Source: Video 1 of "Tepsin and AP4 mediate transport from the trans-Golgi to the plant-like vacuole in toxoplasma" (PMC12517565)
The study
The authors study TgTEP (TGGT1_301410), an ENTH-domain protein picked up in an earlier genetic screen for factors affecting F-actin. They tag the gene, flank it with loxP sites so that rapamycin can delete it, and examine the protein's location, partners and role in the parasite.

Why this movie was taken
It is live imaging of the undeleted condition (no rapamycin). Intracellular parasites, 24 h after infection of human foreskin fibroblasts, express TgTEP-mCherry (magenta) and the actin chromobody-emerald CbEm (yellow), which binds filamentous actin; unbound chromobody may also give diffuse signal. Single merged two-colour panel showing a group of parasites inside a host cell. Widefield fluorescence, 100x objective, one frame every 2.00 s, played at 7 frames per second; 59 frames, so about 2 min. No clock is printed. Scale bar 3 µm.

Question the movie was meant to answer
Where is the TgTEP signal within the parasites, how does it behave over time, and how does it relate, if at all, to the F-actin signal?

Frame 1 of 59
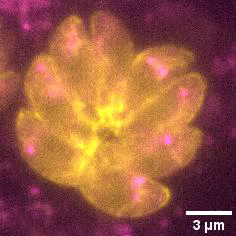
Eight or so Toxoplasma tachyzoites, the products of repeated division, share one vacuole inside a fibroblast. They form a rosette, with tapered apical ends facing outward and basal ends meeting at the centre. Work in other Toxoplasma lines shows that daughters stay linked through a residual body and an F-actin network (PMC5375643). It also shows a second actin pool just apical to the nucleus, made by the formin FRM2 beside the Golgi (PMC6372287). In other eukaryotes, ENTH-domain proteins bind phosphoinositides and often clathrin adaptors. A different Toxoplasma ENTH protein, TgEpsL, sits with AP1 at the trans-Golgi (PMC5415223), so TgTEP could plausibly mark a trafficking compartment.

Here the chromobody is brightest where the basal ends converge, consistent with a filament network joining the parasites. It also outlines their peripheries, while a weaker haze fills the cytoplasm and probably includes unbound probe. In most parasites TgTEP is concentrated in one or two compact spots with fainter patches, mostly in the apical half to middle; one top parasite shows only a faint haze, perhaps because its compartment lies out of focus. Several spots lie just apical to a dim oval that is probably the nucleus, which is where the Golgi and endosome-like compartments sit. The brightest TgTEP spots are therefore away from the densest F-actin, though fine filaments could be lost in widefield blur. Spots outside the vacuole are probably host autofluorescence, since the host does not make TgTEP.

One frame cannot show whether the spots are stable, or whether they move or remodel along actin; the next two minutes test that.

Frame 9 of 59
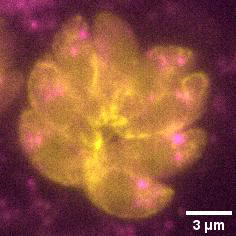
TgTEP marks a compartment that rearranges within seconds and exchanges small elements with the space between it and the hub. Over 16 s, patches stretch, condense and separate, mostly staying between the probable nucleus and the apical end. In the parasite at upper right, the paired spots blur into one patch and then resolve into two, one nearer the apical tip. In the lowest parasite, TgTEP becomes an oblique band and then a compact spot with a diffuse neighbour. This would fit tubules and vesicles remodelling around a Golgi or endosome-like hub, though movement through the focal plane could mimic splitting.

F-actin is equally restless. A curved cable along one parasite's side brightens and fades. On the opposite side, a strand is already touching the brightest TgTEP focus at about 4-8 s and is there again at 16 s. At first a short row of TgTEP puncta trails from this focus toward the basal hub. One spot beside the strand then appears to move about 1.5 µm apically in 4 s and join the focus, as a carrier running along actin might. In the upper-right region, a separate punctum appears off the end of another strand at about 12 s, shifts about 0.4 µm hubward in 2 s and fades.

These are candidate actin-guided carriers, but at 2 s per frame their identity from frame to frame is uncertain: in other Toxoplasma lines Rab6 vesicles run at about 0.9 µm/s (PMC7880465).

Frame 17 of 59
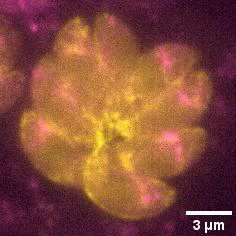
Transient F-actin cables repeatedly link the basal hub to the TgTEP region, so the contact seen earlier was not a one-off. The cable reaching the brightest TgTEP spot fades within about 2 s, yet F-actin signal persists or returns beside that spot and overlaps it before TgTEP spreads into a hooked band. In the parasite just above, a separate cable strengthens along the probable nucleus, reaches the edge of the TgTEP patch, then weakens. Similar strands appear in parasites on the opposite side, while the hub stays bright as its mesh rearranges.

This suggests short-lived filament bundles meeting a tubulovesicular TgTEP compartment, perhaps as tracks or tethers. In one parasite on that opposite side, a compact TgTEP spot appears near the apical end and dims within seconds, possibly a vesicle passing through. Focal drift remains an alternative, and some strands may be parasite borders. TgTEP does not coat the cables, so any association looks local and intermittent.

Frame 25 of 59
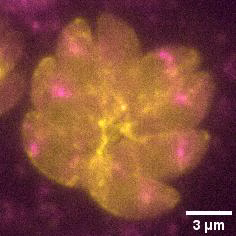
TgTEP appears to sit on a cluster of small, mobile elements that can scatter and regather within seconds. In the parasite with the hooked band, TgTEP resolves into three to five spots, then at about 8 s into this interval into roughly seven separate puncta spread across the apical half. Two seconds later these form two parallel bands, and by the end a single elongated focus. This favours vesicles or short tubules gathering and dispersing over a rigid stack, although a three-dimensional cluster shifting through focus could look similar.

F-actin is present as the scattering begins: at about 4 s a straight strand runs from the hub along this parasite's flank and reaches the TgTEP region. It has faded by the time the puncta are most widely spread, and a strand approaches again only once the focus has re-formed. A lasting cable is therefore not needed for dispersal, but the strand may be part of the parasite border, and its timing does not show whether it helps break the cluster up. In the neighbour above, TgTEP splits into two or three spots for a few seconds, then stays compact while its own cable brightens and fades.

In the lower-left parasite, a few TgTEP puncta briefly appear near the basal hub, so the protein is not strictly confined to the apical half; they may be travelling vesicles.

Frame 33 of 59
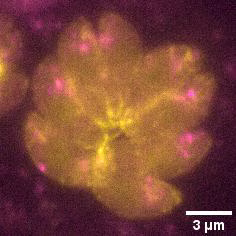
An F-actin cable re-forms along the same path to the TgTEP compartment, which suggests a recurring link between the hub and this site. In the right-hand parasite above the one whose TgTEP scattered earlier, F-actin thickens beside the TgTEP patch, becomes diffuse for several seconds, then reappears as a continuous curved cable from the hub. As it returns, TgTEP changes from a rounded patch to a bright focus about 0.7 µm further apical, with a fainter tail pointing back toward the cable. A tubule or vesicles aligned with actin could produce this, but the order does not show that actin pulls or pushes.

In the neighbour below, the strand from the hub disappears and the single TgTEP focus splits into two, then three or more puncta. Gathering and dispersal therefore recur, again without a prominent cable.

TgTEP also appears abruptly in a top parasite and at the edge of the lower-left one; these could be arriving vesicles or structures entering focus.

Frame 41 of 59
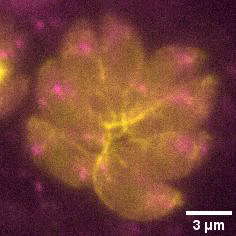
The F-actin network reorganises from a broad basal mesh into long, thin cables, and the link to the right-hand TgTEP compartment outlasts that compartment's change of shape. TgTEP's bright apical focus persists for about 4 s, then within 2 s gives way to a band stretched toward the hub. By about 8 s a compact spot lies roughly 1.7 µm nearer the hub, on the cable, and a second actin strand soon leaves this point along the apical side of the probable nucleus. By the end TgTEP is a loose patch while the cable is sharper than before. A tubule extending along actin and releasing a vesicle could explain this, but so could dispersal of one element and gathering of another. Either way, a strong cable does not hold TgTEP compact.

Near the hub, TgTEP persists on both sides of the cable entering the lowest parasite, and one spot touches that cable in nearly every frame. Some TgTEP can thus linger beside basal F-actin for many seconds, unless these spots belong to a parasite at another depth.

The peripheral spot in the lower-left parasite first shifts about 0.5 µm along the edge toward the base. It then disappears as another appears about 1.6 µm more apically 2 s later. One vesicle could cover that distance, since Rab6 vesicles in other lines run at about 0.9 µm/s and often reverse (PMC7880465), but two separate spots are equally possible.

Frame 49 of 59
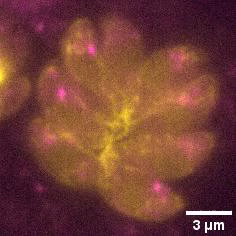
The long F-actin cables shorten or break up while the basal mesh survives, so the hub is the steadier structure and its cables are temporary extensions. The cable to the right-hand TgTEP compartment stays strong for about 6 s and is no longer continuous at 8 s. TgTEP there stretches, brightens at one spot, then becomes patchy, but stays in the same region, so a prominent cable is not needed to keep it there over seconds.

TgTEP gathers independently in two other parasites. In a top parasite, a diffuse patch condenses into a bright focus at about 6-8 s and stays bright, while patchy chromobody signal surrounds it in the apical half, perhaps local filaments near the compartment. In the lowest parasite, TgTEP gathers from a diffuse apical patch into a bright focus within about 6 s, without a visible cable from the hub reaching it. Its basal cable fades, partly returns and ends shorter, and the TgTEP spot touching that cable is lost within about 4 s, although it could have left focus.

On the opposite side, a strand briefly extends toward one TgTEP focus, with faint TgTEP lying along its far end, and F-actin ends beside another focus in the lower-left parasite. Contacts therefore shift between parasites, perhaps reflecting local filament assembly and disassembly; Toxoplasma filaments turn over unusually fast in vitro (PMC10902351).

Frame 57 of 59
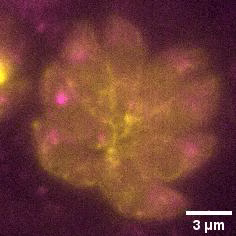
Cables from the hub re-form within seconds and switch between parasites, while TgTEP gathers or scatters on its own schedule. The cable to the right-hand TgTEP compartment is back within about 2 s, and at that moment a TgTEP spot lies on it partway to the hub, as a carrier on actin would; 2 s later the spot is gone. The cable is strongest at about 4 s, then becomes beaded and fades, while TgTEP in that parasite is diffuse from early on. In the parasite below, TgTEP condenses into a focus before a strand from the hub appears alongside the probable nucleus and points toward it. That strand is gone by the end, though some TgTEP remains. Compaction therefore does not need a prominent cable to come first.

On the opposite side, TgTEP stretches into separate spots and regathers into one bright focus. In the lowest parasite the focus elongates, rounds up, then becomes diffuse within a single 2 s step. Other parasites lose their foci at different times, and the focus on the opposite side stays bright. A uniform focal shift therefore does not easily explain the losses, although one tilted parasite could leave focus alone, and rapid vesicle dispersal is also possible.

TgTEP spots also appear beside the hub, perhaps vesicles in transit. The hub itself thins into fine strands with lower contrast, so it remodels too.

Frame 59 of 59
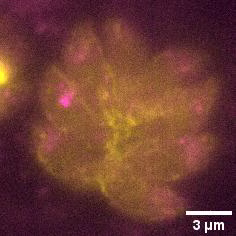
F-actin and TgTEP meet once more in the parasite with the brightest TgTEP focus, this time on the focus's apical side. An actin strand brightens from near the apical tip along the parasite's flank, and its inner end overlaps a small TgTEP extension. Two seconds later the strand is dimmer but still there, and a thin line continues from it toward the hub. It is therefore more likely part of a long filament bundle, or of the border with the neighbour, than a separate apical filament. TgTEP becomes an elongated body with a fainter spot further apically. A tubule or vesicles leaving or joining this compartment would fit, but one contact cannot show that actin caused the change.

Beside the hub, one TgTEP spot sharpens and then vanishes and another fades, consistent with small carriers in transit or leaving focus. The hub looks like a broad mesh again, but its contrast and the sharpness of the parasite outlines both drop at the end, so blur may contribute.

Overall, TgTEP labels a dynamic, mainly apical-to-central compartment, plausibly Golgi or endosome-like, with occasional peripheral and basal puncta. F-actin meets it repeatedly but briefly; whether either depends on the other needs deletion or actin disruption.

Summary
Eight or so tachyzoites share a vacuole, joined basally by a chromobody-rich F-actin hub. At 0 s, TgTEP sits mainly in one or two compact spots in most parasites, between the probable nucleus and apical end. The location suggests a Golgi or endosome-like compartment. Over 0-32 s its patches stretch and separate while thin F-actin strands from the hub meet some patches and fade within seconds; one TgTEP spot appears to move apically beside a strand to join its focus. Between 32 and 48 s, TgTEP in one right-hand parasite scatters into about seven puncta and regathers, as clustered vesicles or short tubules might; a strand is present as scattering starts but not at its peak. A cable reaches the neighbouring TgTEP focus at 64 s, is sharper at 80 s although TgTEP there has loosened, and is broken by 88 s. It returns by 98 s, with a TgTEP spot on it for one frame, and fades by 112 s. At 116 s, one focus remains bright while most others are diffuse. The hub persists throughout but keeps rearranging. The overall dimming fits bleaching and slight blur appears at the very end, but foci are lost at different times in different parasites, so final dispersal is not all a common focal shift.

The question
The movie answers partly. Location is fairly clear: TgTEP concentrates in discrete apical-to-central foci, with fainter patches and occasional peripheral or basal spots (frames 1, 33, 40). Its behaviour is clearly dynamic: foci become bands, split, scatter and regather within seconds (frames 17-33), although axial movement can mimic this. Its relation to F-actin is intermittent proximity. Strands approach or overlap TgTEP (frames 4, 16, 33, 50), but most TgTEP lies away from the hub, and compact foci exist without a visible cable (frame 49). Widefield blur prevents proof of contact, and some strands may be parasite borders. Without organelle markers, deletion or actin disruption, this movie shows neither compartment identity nor dependence. A companion movie of rapamycin-treated LoxP-FRM2 parasites still shows discrete TgTEP foci, so forming a focus probably does not need filaments made by FRM2.

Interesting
1. TgTEP condenses and disperses at different times in connected parasites: the lowest parasite loses its focus in one 2 s step while one on the opposite side stays bright. Each parasite may control its own trafficking despite the shared hub. Confidence is moderate, because tilted parasites leave focus separately. Fast volumetric imaging with Golgi and endosome markers would test this.

2. A TgTEP spot appears at the lower-left parasite's edge at 64 s, shifts about 0.5 µm in 2 s, and by 68 s is replaced by one about 1.6 µm more apical. Speeds of about 0.3-0.8 µm/s, if this is one spot, would suit a carrier near the membrane; Rab6 vesicles run at about 0.9 µm/s (PMC7880465). A micropore is unlikely, since those endocytic sites stay fixed for tens of minutes (PMC10105704). Confidence is low at this frame rate. Faster imaging with secretory markers and single-particle tracking would test it.

3. A chromobody focus in the neighbouring vacuole is visible at the edge by 48 s and seems to brighten. Most of this is rightward drift of about 0.9 µm bringing it into view: at a fixed place in that vacuole the signal stays roughly level while the main rosette dims by about a fifth. It is probably another vacuole's F-actin hub, and whether it is assembling is unknown. A wider, drift-corrected field, with cytochalasin D and a non-binding fluorescent control, would test it.

